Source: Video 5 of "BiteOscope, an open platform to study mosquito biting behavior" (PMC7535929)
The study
The authors build a transparent, warmed host mimic on which freely moving mosquitoes can land, bite and feed, and use imaging and machine learning to describe the behavior of four Aedes and Anopheles species.

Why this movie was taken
Skin is opaque, so the skin-piercing mouthparts are normally hidden once inside a host. This is a close view of one Aedes aegypti female (strain not given for this movie) on the bite substrate: a water-filled culture flask held at 37 °C, with a thin layer of clear artificial meal on its outer surface under a stretched Parafilm membrane. The meal is generally phosphate-buffered saline, with 1 mM ATP where noted; it is not specified for this movie. The camera looks through the substrate at the underside of the mosquito. Grayscale, no fluorescent marker; Aedes were filmed in white light. The stylet appears as a thin needle-like structure. Single panel, playing in real time; recordings were made at 25 or 40 frames per second (which is not stated here). No clock or scale bar. The paper does not identify the long curved line or the small dark speck.

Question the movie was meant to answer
What does the stylet do beyond the membrane, in the liquid?

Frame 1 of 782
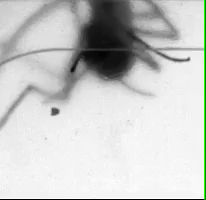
An Aedes aegypti female is standing on the warm membrane with her proboscis probably already touching it, but no stylet can yet be made out in the liquid. We look up at her underside: thorax and head form the dark mass, the faint tapering process beside it is probably an antenna, and the short, sharp, dark rod is probably the labium with its blunt tip in focus at the membrane. A leg end could look similar. On the other side a leg, blurred near the body, becomes sharp toward a hooked end, as a foot planted on the membrane should. The broad blurred arch and the long curved line belong to the setup, not to her.

In mosquitoes generally, the labium sheaths a bundle of six stylets and braces it during insertion (PMC5760625). It buckles back and stays outside while the bundle enters: toothed maxillae help anchor and advance it, the hypopharynx delivers saliva, and the labrum forms the food canal. In Ae. aegypti the labrum tip carries three pairs of sensilla (PMC4549640). In skin, this bundle bends and searches for a vessel. Here heat invites biting but the liquid contains no vessel, so the movie can show what the stylet does without tissue to steer it.

Nothing extends past the blunt tip, so she may not have pierced, or a bundle may point straight toward us. Feeding is not shown.

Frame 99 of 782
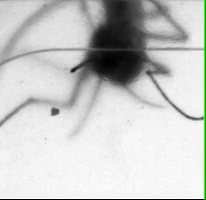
The mosquito is re-bracing herself around a fixed contact point, which is probably her labial tip on the membrane. Early in the interval the leg with the hooked foot, probably a foreleg, is flung outward and replanted ahead of her, and its middle joint then folds. Her head and thorax shift sideways and slightly forward before nearly settling. Pulling the legs toward the body is typical of probing Aedes, so this may be the start of it.

Throughout, the short dark rod next to the head keeps its tip in one place while its base swings with the head. That pivoting is what a proboscis held at one site would do; a planted leg tip is less likely but not excluded.

In mosquitoes generally, the labella at the labium's tip taste the surface and guide the stylets as they enter. She is probably setting her stance to push there, or has already begun piercing. A second faint process beside the head is probably the other antenna. No stylet can be clearly distinguished beyond the contact point, so penetration and feeding remain unproven.

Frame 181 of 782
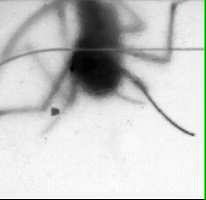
The mosquito is swinging her head and thorax over the fixed contact point, strengthening the case that the rod is her proboscis held at one site. For the first half of the interval she only rocks: the rod tilts briefly and swings back. The foreleg on that side then reaches forward and swings back, and over roughly the last second her head moves about half its width toward the contact. The rod's tip stays put while its base travels with the head, until the rod stands steeply against the head's edge, largely masked by it.

Legs on the other side are repositioned during the same shift, and one tarsus slides inward, then extends ahead of her. She is probably bringing her head over the bite site so that she can push more directly along the stylets. A sustained grip fits piercing, but firm labellar contact alone could also hold the tip. No stylet is distinguishable in the liquid, so neither penetration nor feeding is shown yet.

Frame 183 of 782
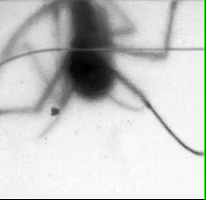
The mosquito shifts sideways over her bite site and kicks a leg outward, while her mouthparts are hidden. Her head and thorax move by roughly a seventh of their width across the labial contact, which they now cover, so neither the labium nor any stylet can be followed here.

The long, smoothly curved process on the other side is her leg, probably the foreleg that was pulled in and stretched out during the last interval. It is blurred near the body, carries a joint partway along and is sharp only toward its outer end, as a leg reaching down to the membrane should be. Its foot now passes out of view ahead of her, and a more rearward leg on that side moves too. She is probably pushing and pulling against the surface to brace her head, as probing Aedes commonly do.

Each captured image is held for three frames in this file, so a change this sudden may simply be the step between neighbouring images and its true speed cannot be judged. Penetration and feeding are not shown.

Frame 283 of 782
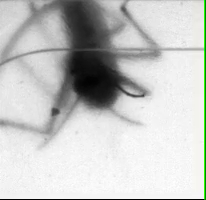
The mosquito swings her head and thorax across the bite site and back again while pulling a planted leg toward her body. Until about frame 257 she moves away from that leg by roughly a third of her thorax's width; then she returns almost to where she began. The curved leg's hooked foot is drawn in until about frame 251 and afterwards hardly moves. The leg's blurred, folded joint becomes the stub beside it. Such pulling is typical of Aedes while they probe, and probably helps press the mouthparts down.

A short dark projection comes out from the head by about frame 211, is longest near 245 to 259, travels with the head and is hidden again by 267. It is probably the labium bowing outward as her head comes over its fixed tip, although foreshortened mouthparts or palps could look similar. A dark point at the earlier contact site shows through the edge of her body around frames 267 to 269, so the labial tip has probably been held there all along.

Her body covers the contact, so penetration and feeding cannot be judged.

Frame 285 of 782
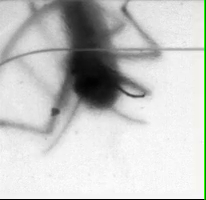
The mosquito holds her stance: head, thorax and feet barely change, with only a very slight turn of the head and antennae. The pulled-in leg keeps its hooked foot planted and its shaft a little more bent, so she is still straining lightly against the surface.

Her labial contact remains hidden under the edge of her body. A pause like this would suit a held bite site, but it neither shows a stylet in the liquid nor shows feeding.

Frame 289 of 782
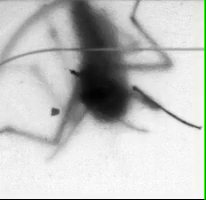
The mosquito steps aside from her bite site and uncovers her labial tip at the same spot where it rested before her body hid it. The tip is a short, dark, nearly end-on rod beside her head, in the same place as at frame 181 to within about a fiftieth of her thorax's width. She has therefore probably kept the labella on one point through all the swinging that came between, as a gripping sheath should.

Her head and thorax move forward and away from the contact by nearly a third of the thorax's width, and the leg that had been pulled in is now stretched out with its hooked foot planted farther from her. Almost nothing changes until this new posture appears within one image, so it is a quick step or omitted time and its speed cannot be judged.

The labial tip is blunt, with no filament beyond it, so the bundle is either sheathed, too short to see or pointing toward us. Feeding is not shown.

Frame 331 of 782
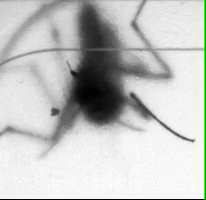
The mosquito has pierced the membrane: a hair-thin stylet bundle shoots out beyond her labial tip into the liquid. None is visible up to frame 305. At 307 it is already about a sixth of her thorax's width in length; by 309 it has shortened to little more than half of that; from about 313 it lengthens again and is longest, near a fifth of the thorax's width, around 321 to 327. She thrusts, draws partly back and thrusts again.

The labial tip stays in place and her body hardly shifts, so this in-and-out motion is probably driven by the muscles that slide the bundle through its sheath, not by her whole body. Tilting of the needle toward us could contribute to the changes in length. It stays straight and keeps nearly the same direction, so she is probing along one line rather than sweeping.

Meanwhile the planted leg on the other side bows against its held foot, which then slips and sweeps forward: she is still pulling on the surface. In skin, repeated probing strokes like these precede finding a vessel (PMC3521732). Feeding is not shown.

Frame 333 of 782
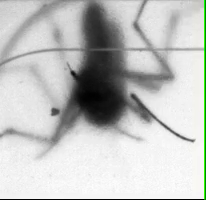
The mosquito shifts her body slightly while her stylet bundle remains in the liquid. Her head and thorax move only a few percent of their width, the exposed end of the labium turns with them, and the fine filament beyond it tilts by a few degrees and looks a little shorter. The labial tip keeps its place, as it would if the bundle were threaded through a hole at that point.

The small shortening could be the start of a withdrawal or simply a needle tipped more toward us. A leg farther back is repositioned at the same moment, while the stretched foreleg keeps its foot planted, so she is adjusting her brace without giving up the site.

The change falls between two neighbouring images, so its speed cannot be judged. Feeding is not shown.

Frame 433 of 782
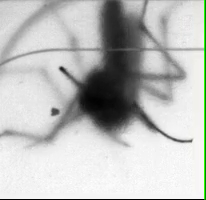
The mosquito withdraws her stylet and gives up this bite site. The filament shortens to a fine point between about frames 333 and 351 although the labial tip does not move, remains a point until about 389 and is gone by 397, so the bundle has probably slid back into its sheath. A needle turning toward us would also look short, but the later loss of the point favours withdrawal.

With the bundle in, the head moves away from the contact and uncovers more of the labium. The labial tip starts to slide about frame 405, and at 423 it springs clear, landing about a fifth of a thorax width away. This is a sensible order: the anchoring stylets come out first and the labella let go afterwards.

The planted foreleg bows more strongly between about frames 350 and 383, its foot held, so she keeps pulling on the surface. Between 416 and 433 she takes a new stance, her thorax swinging toward that leg. In skin, mosquitoes likewise withdraw and try another spot, even after probing places without vessels (PMC3521732). No feeding is shown.

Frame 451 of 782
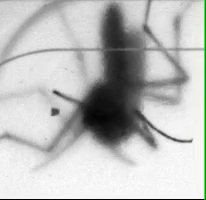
The mosquito walks forward with her proboscis held out to the side, moving its tip across the membrane in search of another place to bite. The blunt labial tip stays near its new contact until about frame 443, then moves ahead with her body, ending about half a thorax width from where it was at 433. No filament shows beyond it, which fits a bundle resting in its sheath.

Because the tip now travels with the head and is not held while the head moves around it, she is probably touching and tasting with the labella, not gripping. Her feet step with her: the foreleg on the other side keeps its hooked foot planted while its folded joint moves forward with the body, opening into two visible segments.

Her abdomen, its end now in view, is slender, so the first insertion brought no large meal. A small sip would not show.

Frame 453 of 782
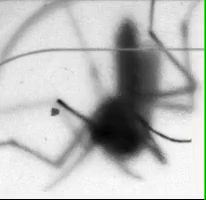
The mosquito lurches forward and drags her proboscis with her. Head, thorax and abdomen advance nearly half a thorax width, and the labial tip follows about half as far, so the labium slides over the surface and more of it comes out from beneath her head. No stylet extends beyond it. A bundle inserted in the membrane would have kept that tip in place, so she is still between bites.

The foreleg on the other side keeps its hooked foot planted while her body passes over it, and other feet move less than the body: she is swinging over her feet as well as stepping.

The shift appears between neighbouring images, so its speed cannot be judged. Her abdomen looks slender and feeding is not shown.

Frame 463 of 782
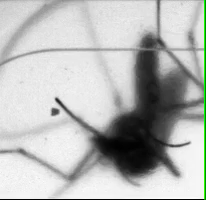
The mosquito settles her labial tip at a new spot and then swings her body away from it without losing the contact. From about frame 455 the tip shifts by only a small fraction of her thorax's width, while between 461 and 463 her head and thorax move a further third of a thorax width. The labium is drawn out into its longest view yet and bows slightly.

A tip that stays while the head moves is how she held her first site, so she has probably chosen this place and is pressing the labella against it. No filament extends beyond the blunt end, so she has not visibly pierced here.

The hooked foot on the other side also stays planted, its leg bending as her body passes over it. Her abdomen remains slender; feeding is not shown.

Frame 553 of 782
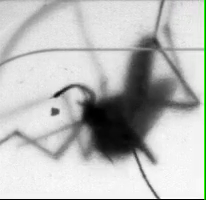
The mosquito pierces the membrane again, at her second site. She returns toward the contact by about frame 467 and then presses on it for some 75 frames with her labial tip fixed and the labium only gently arched. At about 543 the labium arches strongly for a moment, and at 547 a short fine point stands beyond its tip for the first time here. It is still there at 553. It is only a few percent of the thorax's width long, so the bundle has just entered, or points steeply toward us.

From 549 to 553 her head swings toward the contact and the labium bends into a deep arch. In mosquitoes generally, the sheath folds back like this as the bundle goes in, because its tip stays outside while the head comes closer. A thinner line inside the arch near the head may be the bundle leaving the sheath, though a palp could look similar.

At the same time the foreleg on the other side straightens and is thrown ahead of her, its foot passing out of view, as part of her pulling and bracing. The abdomen shows no clear swelling; feeding is not shown.

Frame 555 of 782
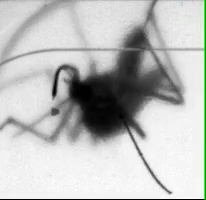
The mosquito swings her head and thorax toward the bite site by about four tenths of her thorax's width, and her labium folds into a hairpin around its fixed tip. The short stylet point is still visible beyond that tip and has turned with the end of the labium, so the inserted part is being aimed by the way the sheath and head are tilted.

In mosquitoes generally, the labium buckles like this while the stylets go in, so she may be driving the bundle deeper. The visible point has not clearly lengthened, however; her head may simply have swung closer, or the bundle may run toward us.

The foreleg on the other side, with its joint and hooked foot, is again planted in view. The move falls between neighbouring images, so its speed cannot be judged. Feeding is not shown.

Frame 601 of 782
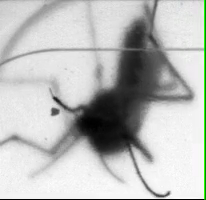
The mosquito turns the inserted stylet through a wide angle with the end of her labium, and then extends it. Until about frame 589 only a short fine point stands beyond the stationary labial tip. It grows from about 591 and by 601 is a clear hair-thin filament nearly a fifth of the thorax's width long. She is probably advancing the bundle through the membrane, although a shaft tilting flatter to our view would also look longer.

Her head and thorax rock over the bite site, partly return by frame 570, then swing farther round it. The labium opens from its hairpin and reverses its curve, and the stylet follows it round by more than a right angle, from one side of the labium's resting direction to the other. Her moving head is therefore probably aiming the stylets. At 601 the filament also leans off the line of the labium's end, so some bending is added.

The foreleg keeps its hooked foot almost planted as its shaft bows, so she is still pulling on the surface. The abdomen shows no clear swelling; feeding is not shown.

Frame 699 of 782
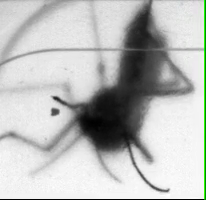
The mosquito sweeps her stylet back and forth through the liquid around the puncture, pushes it to its greatest reach, then draws most of it out of view. Between frames 601 and 621 the filament swings through roughly a right angle, but not in one stroke: it crosses over at 613, flicks most of the way back by 617 and crosses again by 619. It is longest near 635, over a quarter of the thorax's width, then swings back by about 641. The labial tip stays put throughout.

The end of the labium tilts by about 70° in step with the stylet, as a lever would turn about the hole in the membrane, so movements of the head probably do most of the aiming. The stylet turns somewhat farther than the labium and is visibly curved at 615 to 617 and at 631, so it also bends, either actively or by touching the flask wall. From about 613 to 657 a thinner straight line bridges the bend in the labium near the head, probably the bundle lying outside its folded sheath; a palp could look similar.

From about 637 to 667 the stylet shortens to a fine point and stays short through 699, apart from a brief turn at 685. Partial withdrawal is likely, though a tip turned toward us would also look short. In skin, mosquitoes' mouthparts are highly mobile and bend strongly while they probe (PMC3521732); here she does it in open liquid. No clear abdominal swelling shows feeding.

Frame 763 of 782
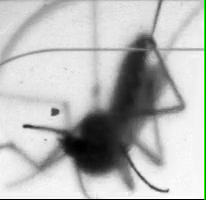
The mosquito finishes withdrawing her stylet, abandons this second puncture and puts her proboscis down at a new site. The fine stylet point fades out by about frame 711 while the labial tip is still in place; the tip leaves at 715 to 717. Stylets first, labella afterwards is the order she followed when leaving her first site, and it supports the reading that the earlier shortening was a withdrawal into the sheath. A faint spot stays on the membrane where the tip had been. It could be the puncture, but a leg's shadow lay over the place before, so it may be older.

The labium then swings out as a blunt, nearly straight rod, blurred around 735 as if lifted off the surface. By about 747 its tip comes to rest well away from the old site and hardly moves until 763 while her head and thorax continue forward past it. She is probably tasting the surface with her labella, and may be bracing for another attempt, but no new piercing is visible.

The foreleg keeps its hooked foot fixed through all this. Her abdomen is still slender: she may have left without a meal, though a small sip would not show.

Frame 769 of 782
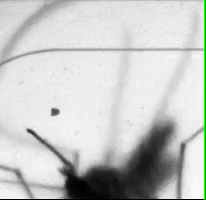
The mosquito carries her body forward and sideways while keeping her labial tip near its new contact, and she does not start another bite here. Her head draws away from that tip, so more of the proboscis shows and its slight arch straightens. In mosquitoes generally, insertion does the opposite, with the head closing on the tip as the labium buckles. No stylet is visible beyond the blunt end, so the bundle is probably still sheathed. The tip holds until 767 and then slips a short way toward the head, which suggests labella resting lightly on the surface, perhaps tasting it, rather than anchored stylets. This weakens my suggestion that she was bracing to pierce.

The long hooked foreleg is still planted at 767 but has left its foothold by 769, and legs farther back swing outward, so she is stepping. These changes come in a few sudden image-to-image steps, so their speed cannot be judged. The abdomen remains slender, with no sign of a large meal.

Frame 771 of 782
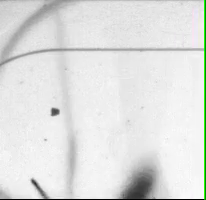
The mosquito leaves her third contact site without a visible bite and carries her proboscis away with her. The blunt rod that is probably her labium has moved by about a thorax width, in the same interval in which the end of her abdomen moves forward by a somewhat smaller amount. Her whole body is therefore travelling head first out of view, not pivoting over a held tip. Anchored stylets would have kept that tip in place, so this supports the idea that the labella were only resting on the surface.

No stylet shows beyond the tip, which fits a bundle still in its sheath. The rod stays sharp, so she is probably walking close to the membrane rather than flying off, although a leg end could look similar. A blurred, probably raised hind leg has swung to a new position.

The move falls between neighbouring images, so its speed cannot be judged. Too little abdomen remains in view to judge feeding.

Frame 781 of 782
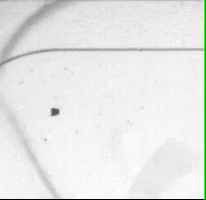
The mosquito carries her head, proboscis and abdomen out of view, ending the visible probing without another bite. The labial tip and the abdomen's end are only just at the edge of view at frame 775 and gone by 777, so nothing held her mouthparts at the surface.

The slender limb that trails her is probably a hind leg. At 775 it is straight and in sharp focus, so it is close to the membrane; by 777 it is faint and blurred in a different place, so it has lifted away. It is still moving at 781. A broad, evenly translucent patch appears in frame 781. It could be part of a wing or its shadow, but one faint appearance cannot show whether she is taking off or walking.

No stylet remains in the liquid, which agrees with both earlier withdrawals. In mice, most bites by another mosquito, Anopheles gambiae, involved several probings (PMC3521732), so leaving sites is ordinary behaviour. The movie supports thrusting at the first site and sweeping and retraction at the second, but the last clear view of her slender abdomen gives no evidence of a large meal.

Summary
In mosquitoes generally, the labium guides and braces the stylet bundle and buckles back outside as the bundle enters. Here an *Aedes aegypti* female stands on the warm membrane, her labial tip probably in contact from the start. She pierces it visibly at two sites. At the first, a hair-thin stylet appears beyond the labial tip at frame 307, draws partly back, extends again by 315 to 327, shortens to a point by 351 and is gone by 397. The labial tip springs free at 423. She walks on, dragging the blunt labium, and settles it at a second site by about 455 to 467. A stylet point shows there from 547 as the labium arches into a hairpin (553–555). The stylet lengthens from 591, sweeps back and forth from 601 to about 641, is longest near 635, and shortens to a point by 667. The point is gone by about 711 and the labium leaves at 715 to 717. She rests it at a third spot without visible piercing and is mostly gone by 777. The long hooked, curved process on her other side is a leg, which she pulls and replants while probing. If the file runs at 25 or 40 frames per second, the two insertions become visible at about 12 or 8 s and 22 or 14 s. Each captured image is held for three frames, however, so times and speeds are uncertain.

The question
The movie answers this partly. Beyond the membrane the stylet does three things. It slides in and out along one line (307–327). It sweeps through roughly a right angle and back, more than once, while the labial tip stays put (601–641). It is drawn back, probably into the sheath, before the labella let go, at both sites. Its visible length reaches about a fifth of the labium's. These movements resemble the mobile, bending mouthparts seen in skin, where some females probe vessel-free areas for seconds, withdraw and try elsewhere (PMC3521732). Here there is no vessel or tissue, so tissue is probably not needed to trigger sweeping or retraction. In a single view, tilting toward us could mimic shortening. The movie does not separate active tip bending from body-driven swinging or contact with the flask wall. Neither fluid uptake nor abdominal swelling is visible.

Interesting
1. At the second site the end of the labium tilts by about 70° in step with the stylet's right-angle sweep, as if the bundle pivots in the membrane hole. Head movement may aim the stylets. I am moderately sure, though the stylet also turns farther than the labium and is visibly curved at 615–617 and 631, so bending contributes. Track head and stylet angles from two views, and compare females with the head or thorax gently restrained.

2. At the first site the stylet goes out, partly back and out again within about 15 frames (307–321) while body and labial tip hardly move. The bundle's own muscles probably drive these strokes, and the head and body the sweeps. Confidence is moderate, because tilt could mimic length changes. Film from the side at a higher frame rate to measure stroke length and frequency.

3. She withdraws twice and leaves, her abdomen still slender. She may have sampled the liquid and rejected it, but disturbance or normal multi-site probing could explain this equally well. Confidence is low. Compare meals with and without ATP, dyed to detect sips, and repeat after impairing stylet sensory neurons.

